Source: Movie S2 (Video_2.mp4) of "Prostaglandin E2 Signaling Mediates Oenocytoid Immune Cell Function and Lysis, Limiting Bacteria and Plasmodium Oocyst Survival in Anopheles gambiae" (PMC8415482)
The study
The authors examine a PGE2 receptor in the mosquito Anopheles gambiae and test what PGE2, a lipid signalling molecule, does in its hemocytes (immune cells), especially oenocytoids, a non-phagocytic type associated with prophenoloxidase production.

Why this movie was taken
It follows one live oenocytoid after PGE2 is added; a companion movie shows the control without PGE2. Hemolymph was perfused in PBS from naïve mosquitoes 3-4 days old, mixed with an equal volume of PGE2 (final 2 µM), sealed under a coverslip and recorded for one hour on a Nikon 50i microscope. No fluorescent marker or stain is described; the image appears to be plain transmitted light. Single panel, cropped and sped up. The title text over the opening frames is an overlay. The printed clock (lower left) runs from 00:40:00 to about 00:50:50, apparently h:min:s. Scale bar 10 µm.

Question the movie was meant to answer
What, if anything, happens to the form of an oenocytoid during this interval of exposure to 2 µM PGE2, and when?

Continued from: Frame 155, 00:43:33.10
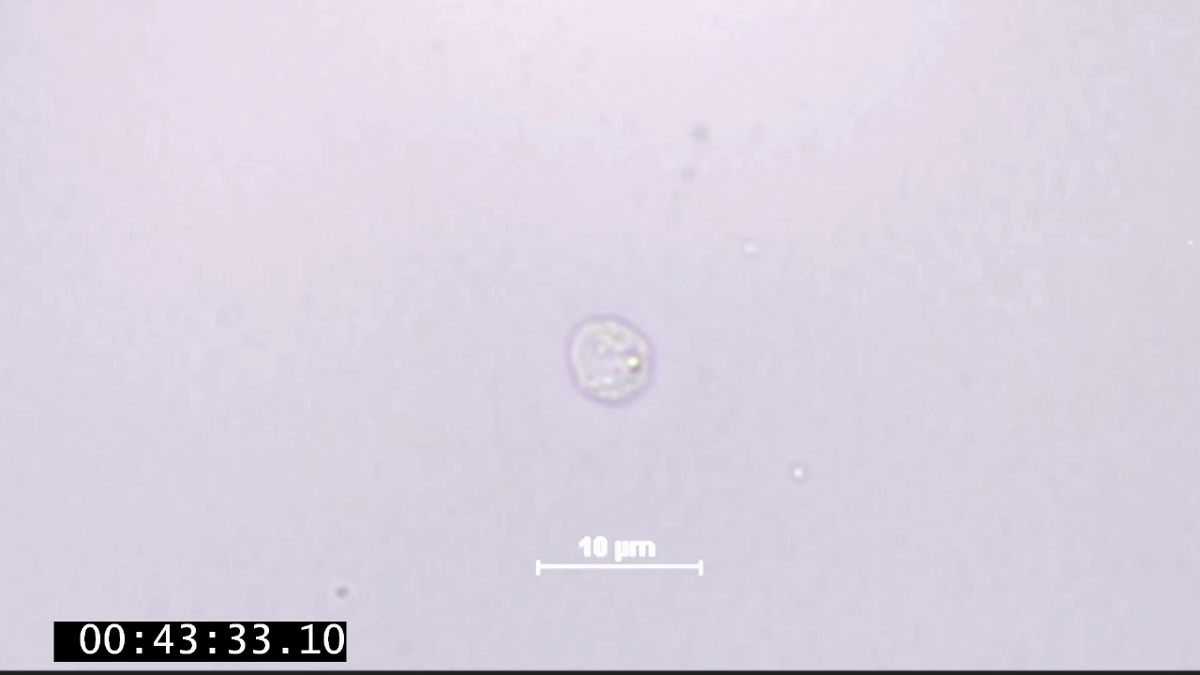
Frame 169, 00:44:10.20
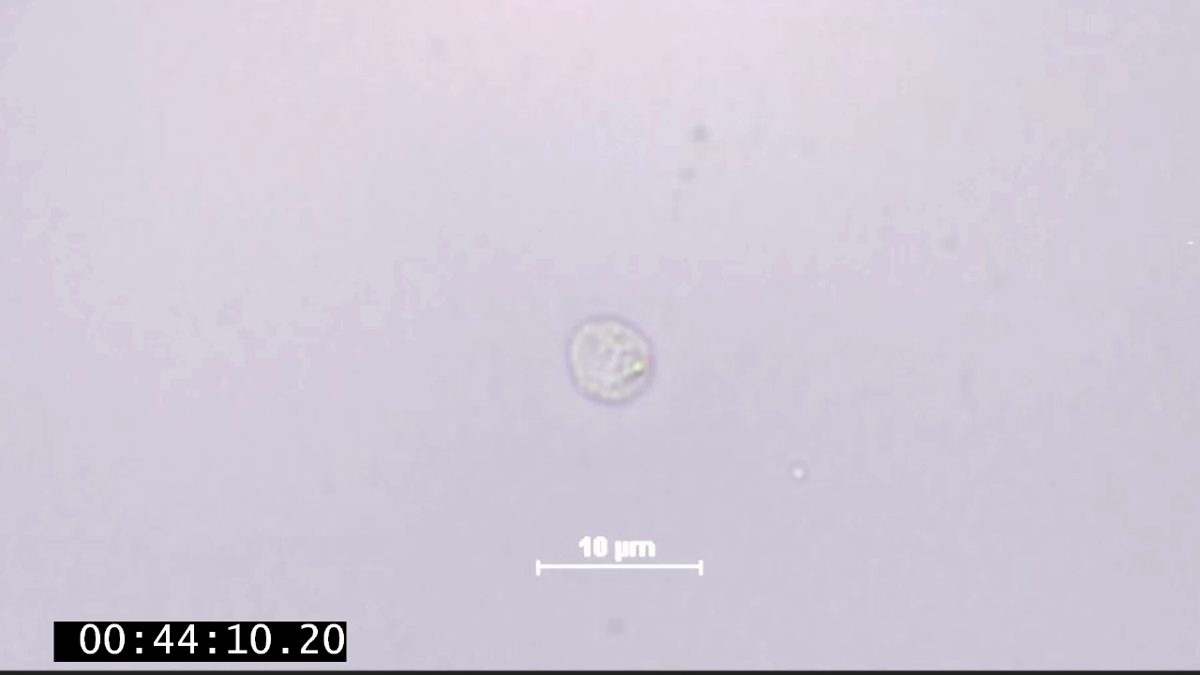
The oenocytoid stays intact over these 37 seconds while its interior keeps shifting slowly. The bright inclusion moves roughly 0.4 µm back toward the nearby membrane, opposite to its earlier inward creep, and its dark neighbour moves with it. The pair is therefore probably one refractile body. The granules below the centre become less distinct, though dimming of the field could account for some of that.

Back-and-forth movement fits loosely held cytoplasm or slight cell rocking better than steady loss of internal order, and it cannot be assigned to PGE2. The edge is continuous, the diameter is still about 5.3 µm, and neither swelling nor blebbing is visible, so lysis has not visibly begun.

A blurred particle in another plane appears to travel more than 15 µm through the fluid, if it is the same one throughout. My earlier expectation that released particles would linger beside the cell is therefore less secure.

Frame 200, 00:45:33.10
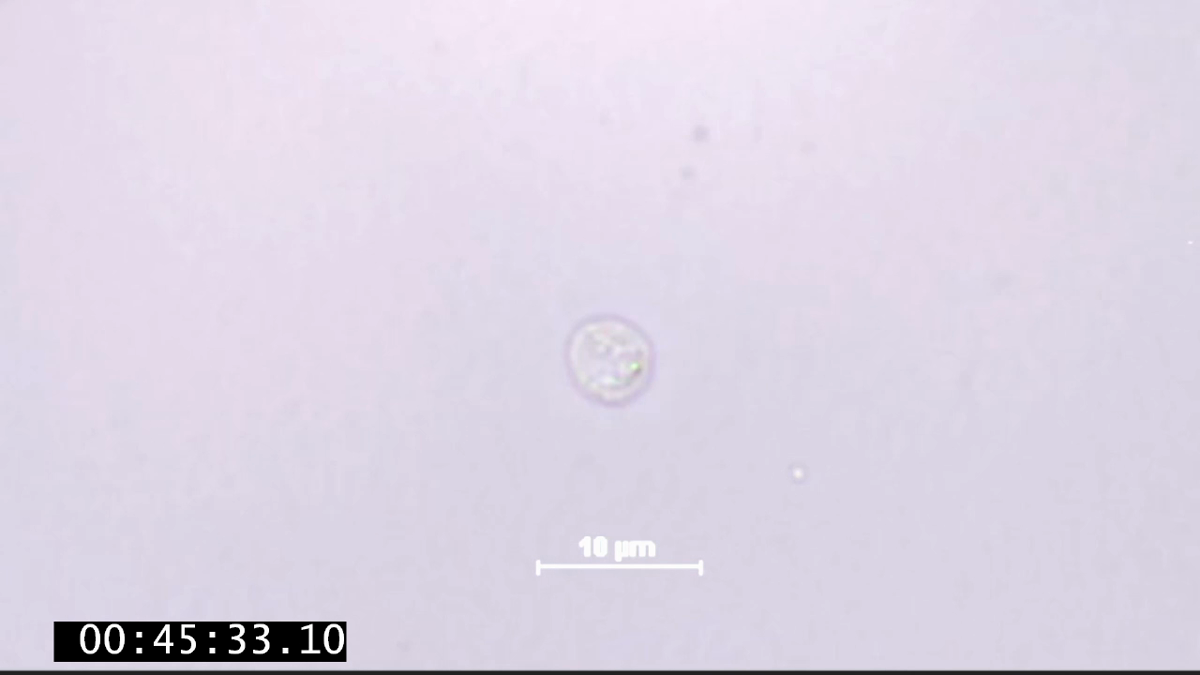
The oenocytoid remains intact over these 83 seconds, with its granular interior still shifting but no sign of lysis. Its diameter stays near 5.3 µm and its edge is continuous, without a bleb or a visible cloud of contents outside, so the membrane still appears to hold the cell together and no swelling has begun.

The refractile inclusion stays beside the membrane but looks smaller and less bright from about 00:44:53. The settled particle outside remains sharp, so the inclusion has probably tilted or moved slightly in depth; loss of its material is possible but not shown. The granules also regroup into patches around a paler central area, as they did earlier. This suggests cytoplasm that lets its contents move locally, by thermal jostling or cytoskeletal activity, and not progressive emptying. Any PGE2 signalling still has no visible outcome that could be separated from this background movement.

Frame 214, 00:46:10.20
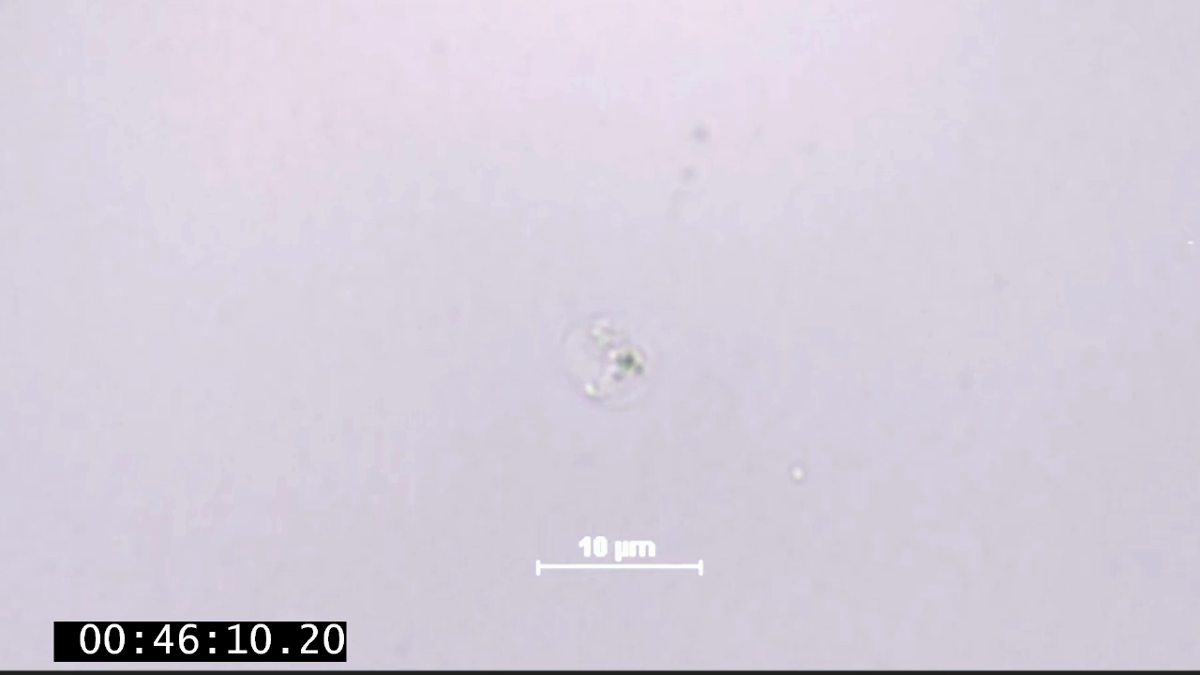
The oenocytoid now loses its integrity and most of its optically dense contents. It still has its dense cytoplasm and closed rim at 00:45:54; by 00:45:57 the rim has faded and the cytoplasm is paler, by 00:46:00 about half of the rim's contrast has gone, and by 00:46:05 only a faint round outline enclosing clumped granules remains. The settled particle nearby stays sharp, so neither defocus nor dimming explains this. The membrane has probably become permeable, letting soluble protein escape until the interior nearly matches the fluid in refractive index.

The ghost keeps roughly the cell's original 5.4 µm diameter, widening by at most a few tenths of a micrometre as the change starts. No bleb or particulate burst is seen, so leakage through a breach fits better than explosive bursting. The granules draw into clusters, and where the inclusion and its dark partner sat there is now a dark mass about twice as dark as that partner. Loss of the surrounding dense cytoplasm would itself make a refractile body stand out, so collapsed granules or nuclear material are possible but darkness does not show melanin.

This resembles the rupture by which other insects' oenocytoids release prophenoloxidase, but release is not imaged here, and attributing it to PGE2 needs the control.

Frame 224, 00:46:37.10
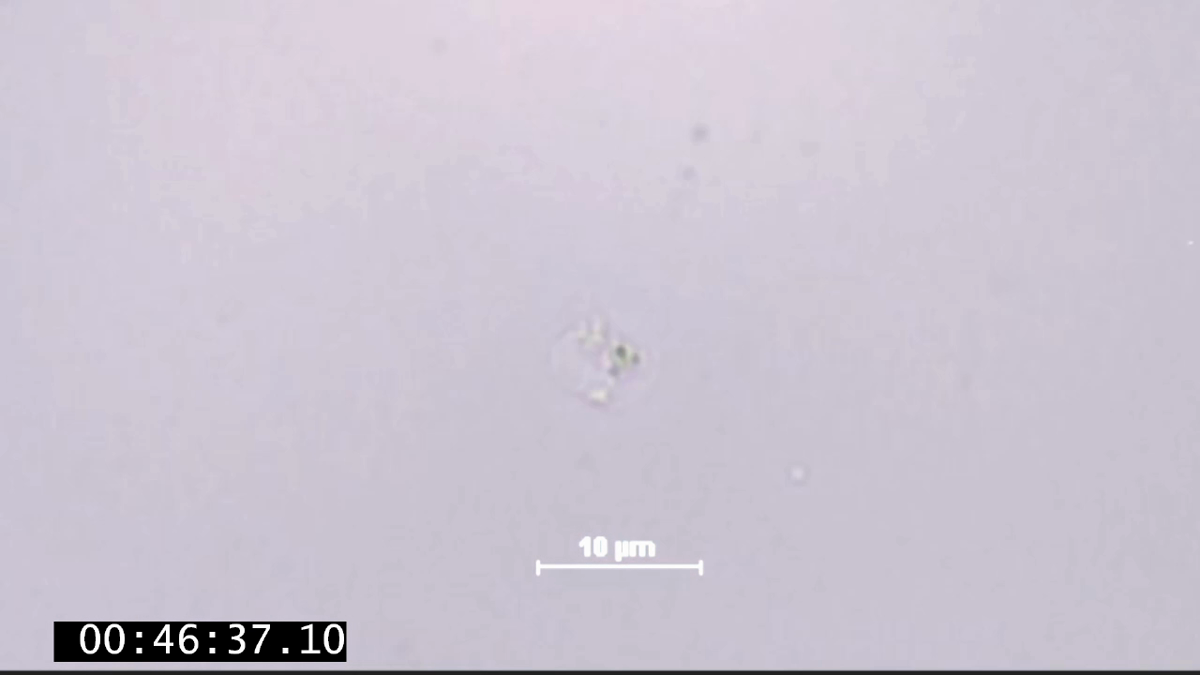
The ruptured oenocytoid remains a ghost: its dense cytoplasm does not return, while its granules stay together instead of dispersing. The remaining membrane, perhaps with some cytoskeleton, probably retains these larger bodies after soluble protein has escaped. The dark mass and the upper granule cluster shift about 0.7 µm toward the emptied side, whereas the lower granule keeps nearly the same place, so the residue is loosely held and does not move as one rigid body.

On the granule-poor side the envelope begins to enclose a clear, smooth space, first traced as a continuous curve at 00:46:21, and by the end its edge lies up to 1 µm farther out than at 00:46:10. Water entry into a partly resealed membrane, or a weakened membrane bulging outward, could do this. The settled particle blurs at 00:46:21 and again from 00:46:27 onward, so focus may exaggerate the widening, but the edge continues outward while that blur stays nearly constant. The dark mass looks larger only in two brief moments of defocus, at 00:46:21 and 00:46:29, so this is no sign of growth or progressive melanization. No granules are seen escaping.

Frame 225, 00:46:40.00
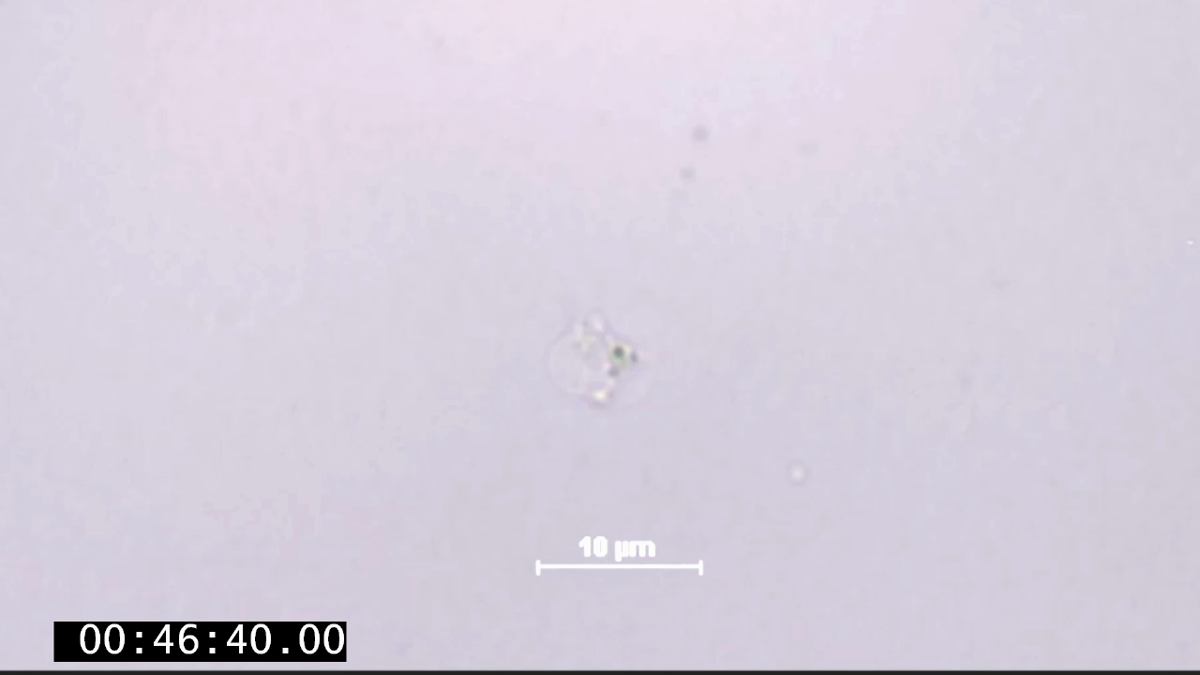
The ruptured oenocytoid remains a ghost, but its residual envelope now looks like a thin, rounded membrane bulging around clear fluid. On the granule-poor side the outline is smoother and easier to follow, and lies about 0.2 to 0.5 µm farther out than three seconds ago, most on the side toward the lower granule, while the settled particle looks much the same. This makes focus a weaker explanation for the widening in the last note, although the brighter field may help reveal the edge. Water entry into a partly resealed membrane, or membrane detached from its cytoskeletal support, could produce such a bulge.

The upper granules separate slightly, and a small rounded projection appears beside them. It may be a membrane bleb or vesicle, but a granule changing depth could look similar. The dark mass and lower granule hardly move, so some residual scaffold probably still holds them. The dark mass has not grown, and no granules are seen escaping.

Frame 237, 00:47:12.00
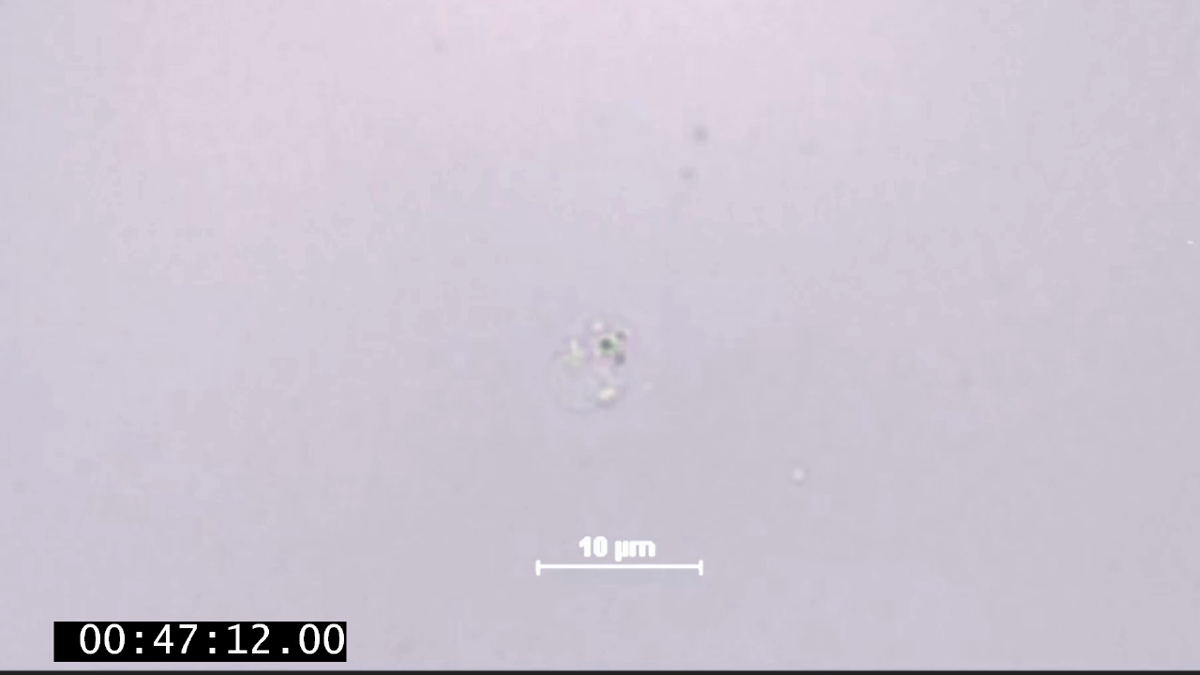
The ruptured oenocytoid remains a ghost, and its residue swings around inside the envelope. The dark mass, the upper granules and the clear bulge all turn the same way, the dark bodies by about 50 degrees, while the lower granule moves only slightly. About 40 degrees of this happens in the first eleven seconds, then the turning slows almost to a stop. The settled particle stays put, so the field is not drifting. The ghost has probably rolled or twisted on a weakened attachment, so my last note's inference of a scaffold holding the dark mass in place is now weaker.

The dark mass resolves as three dark bodies that turn together and keep their spacing, so they are bound to each other, perhaps as clumped granules or nuclear remnants. They neither grow nor darken, so progressive melanization is not visible.

The envelope is not static: the bulge's edge swings and pushes about 0.5 µm farther out, and a second, very faint rounded lobe lies on the opposite side of the granules, so the whole ghost now spans a little over 7 µm against the intact cell's 5.4 µm. Water entry into membrane that still closes off space could do this. A tiny speck appears near its edge by 00:46:59, but its origin is not seen, so granule escape cannot be claimed.

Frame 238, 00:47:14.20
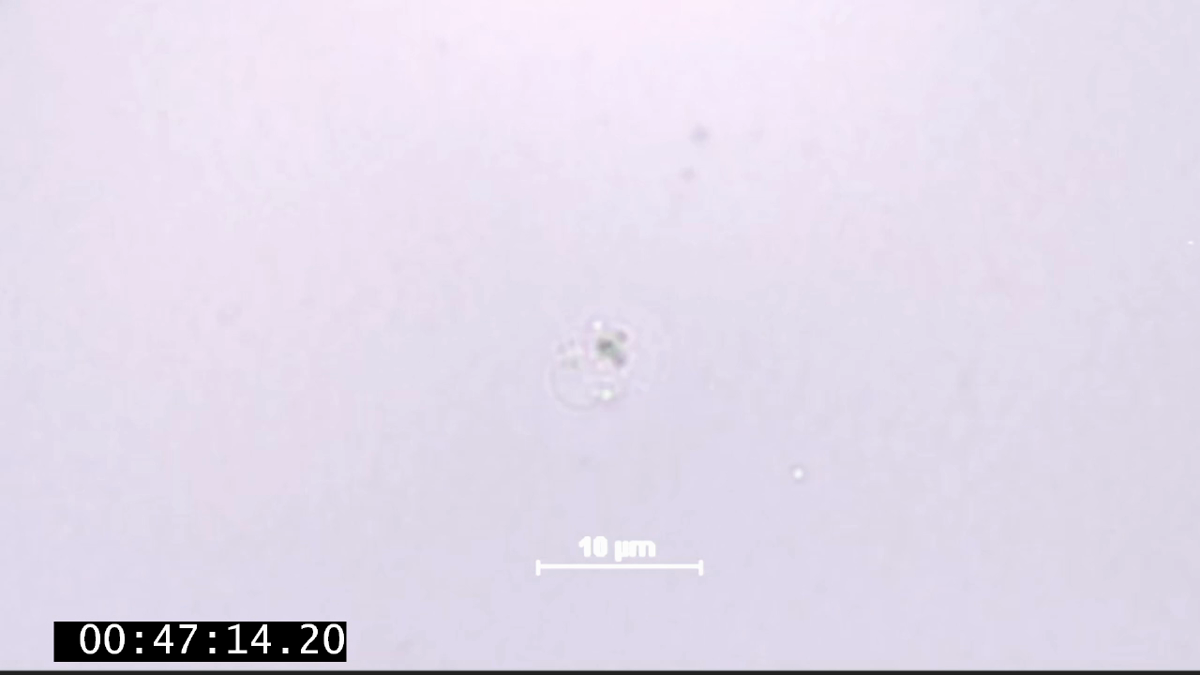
The ruptured oenocytoid's residue holds still: the dark bodies, the lower granule and the clear bulge all keep their places over these two seconds. The turning described in the last note has therefore paused, at least briefly, probably because the ghost is still attached to the glass at some point.

The bulge membrane now shows as a thin, smooth arc, curving around a clear space roughly 3.5 to 4 µm across. Such an even curve fits a membrane under slight tension, such as a blister or partly resealed vesicle, better than a torn flap. Two seconds are too short to say whether it has stopped moving outward. The settled particle sharpens and the field brightens at the same time, so focus and light explain why the arc is clearer and why its apparent edge shifts slightly.

The same focus shift probably makes the dark bodies look merged and the upper granules dimmer, so neither fusion nor granule loss is shown. No further release of particulate material is visible.

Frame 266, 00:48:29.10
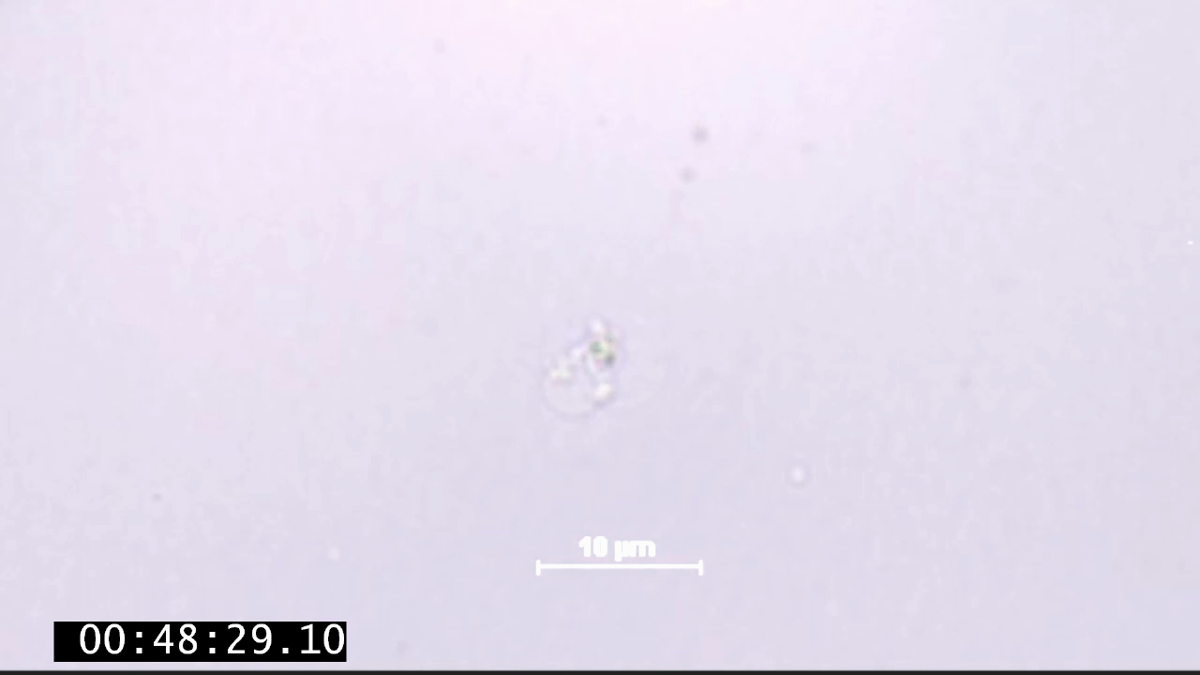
The ruptured oenocytoid's clear bulge pushes slowly outward and then comes to rest. Its edge moves another 0.5 µm or so away from the dense bodies between 00:47:17 and about 00:48:24, slowing steadily, and the upper granules travel with it by about 0.7 µm. The settled particle keeps the same blurred look throughout those 67 seconds, so focus does not explain the movement. The bulge does not grow as it goes: its curve stays near 3.6 to 4 µm across and becomes rounder. A closed or supported membrane easing into a relaxed shape, perhaps as the residue turns, fits this better than an open tear, and little net water seems to enter it now.

On the opposite side the other lobe of the envelope persists as a very faint, broken arc about a micrometre beyond the cell's original edge. With both lobes the ghost is nearly 8 µm wide, so the membrane has spread well past the intact outline while the granules stay between the lobes. The dark bodies separate visibly again and the granules brighten, supporting the earlier view that neither fusion nor granule loss had occurred. The dark material becomes slightly fainter and does not spread, so progressive melanization is still not visible.

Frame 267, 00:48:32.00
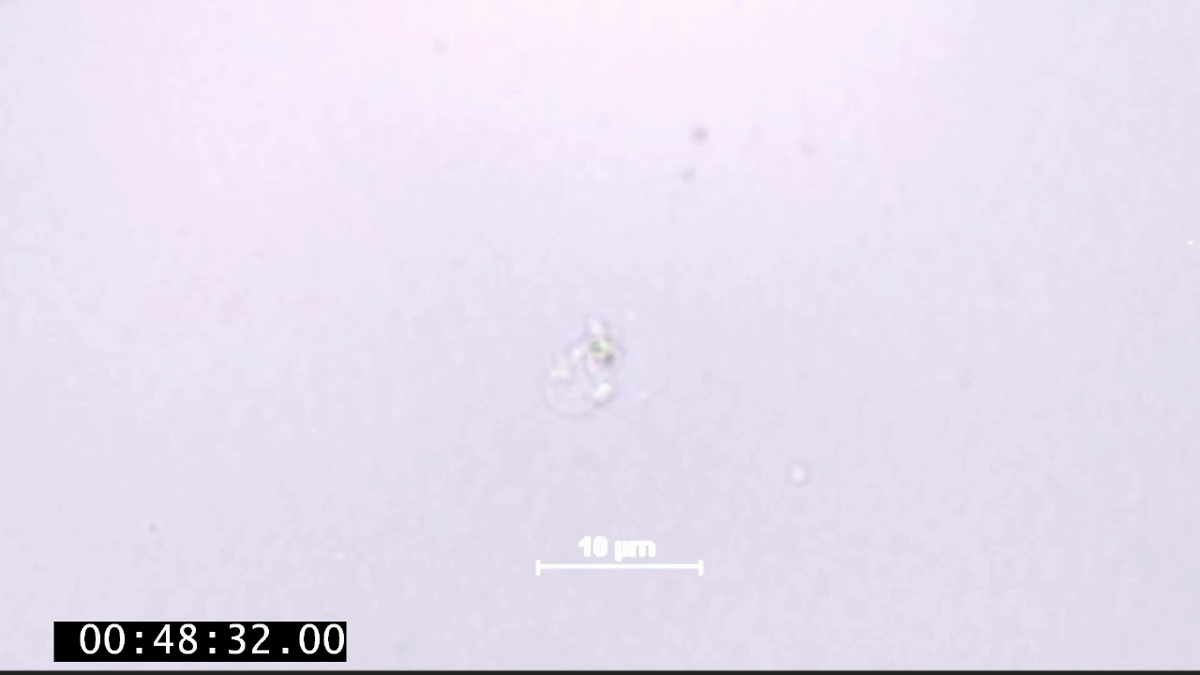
The ruptured oenocytoid's residue is stable over these three seconds. The clear bulge stays about 4 µm across and the dense bodies keep their places along its inner side, so there is no visible net water entry or collapse. This continues to fit a partly resealed vesicle or supported blister.

On the opposite side, two tiny bright specks appear about 2 µm or a little more from the dense bodies, near the faint arc of the envelope's other lobe. Neither was distinct there three seconds earlier, although focus is unchanged, so they are probably very small particles jostling in and out of the focal plane, inside the lobe or just above it, and not fixed fragments of membrane. Whether they came from the cell cannot be told: no granule is seen leaving the main cluster, so this is not evidence of fresh release. The dark bodies neither enlarge nor spread, so there is still no visible melanization.

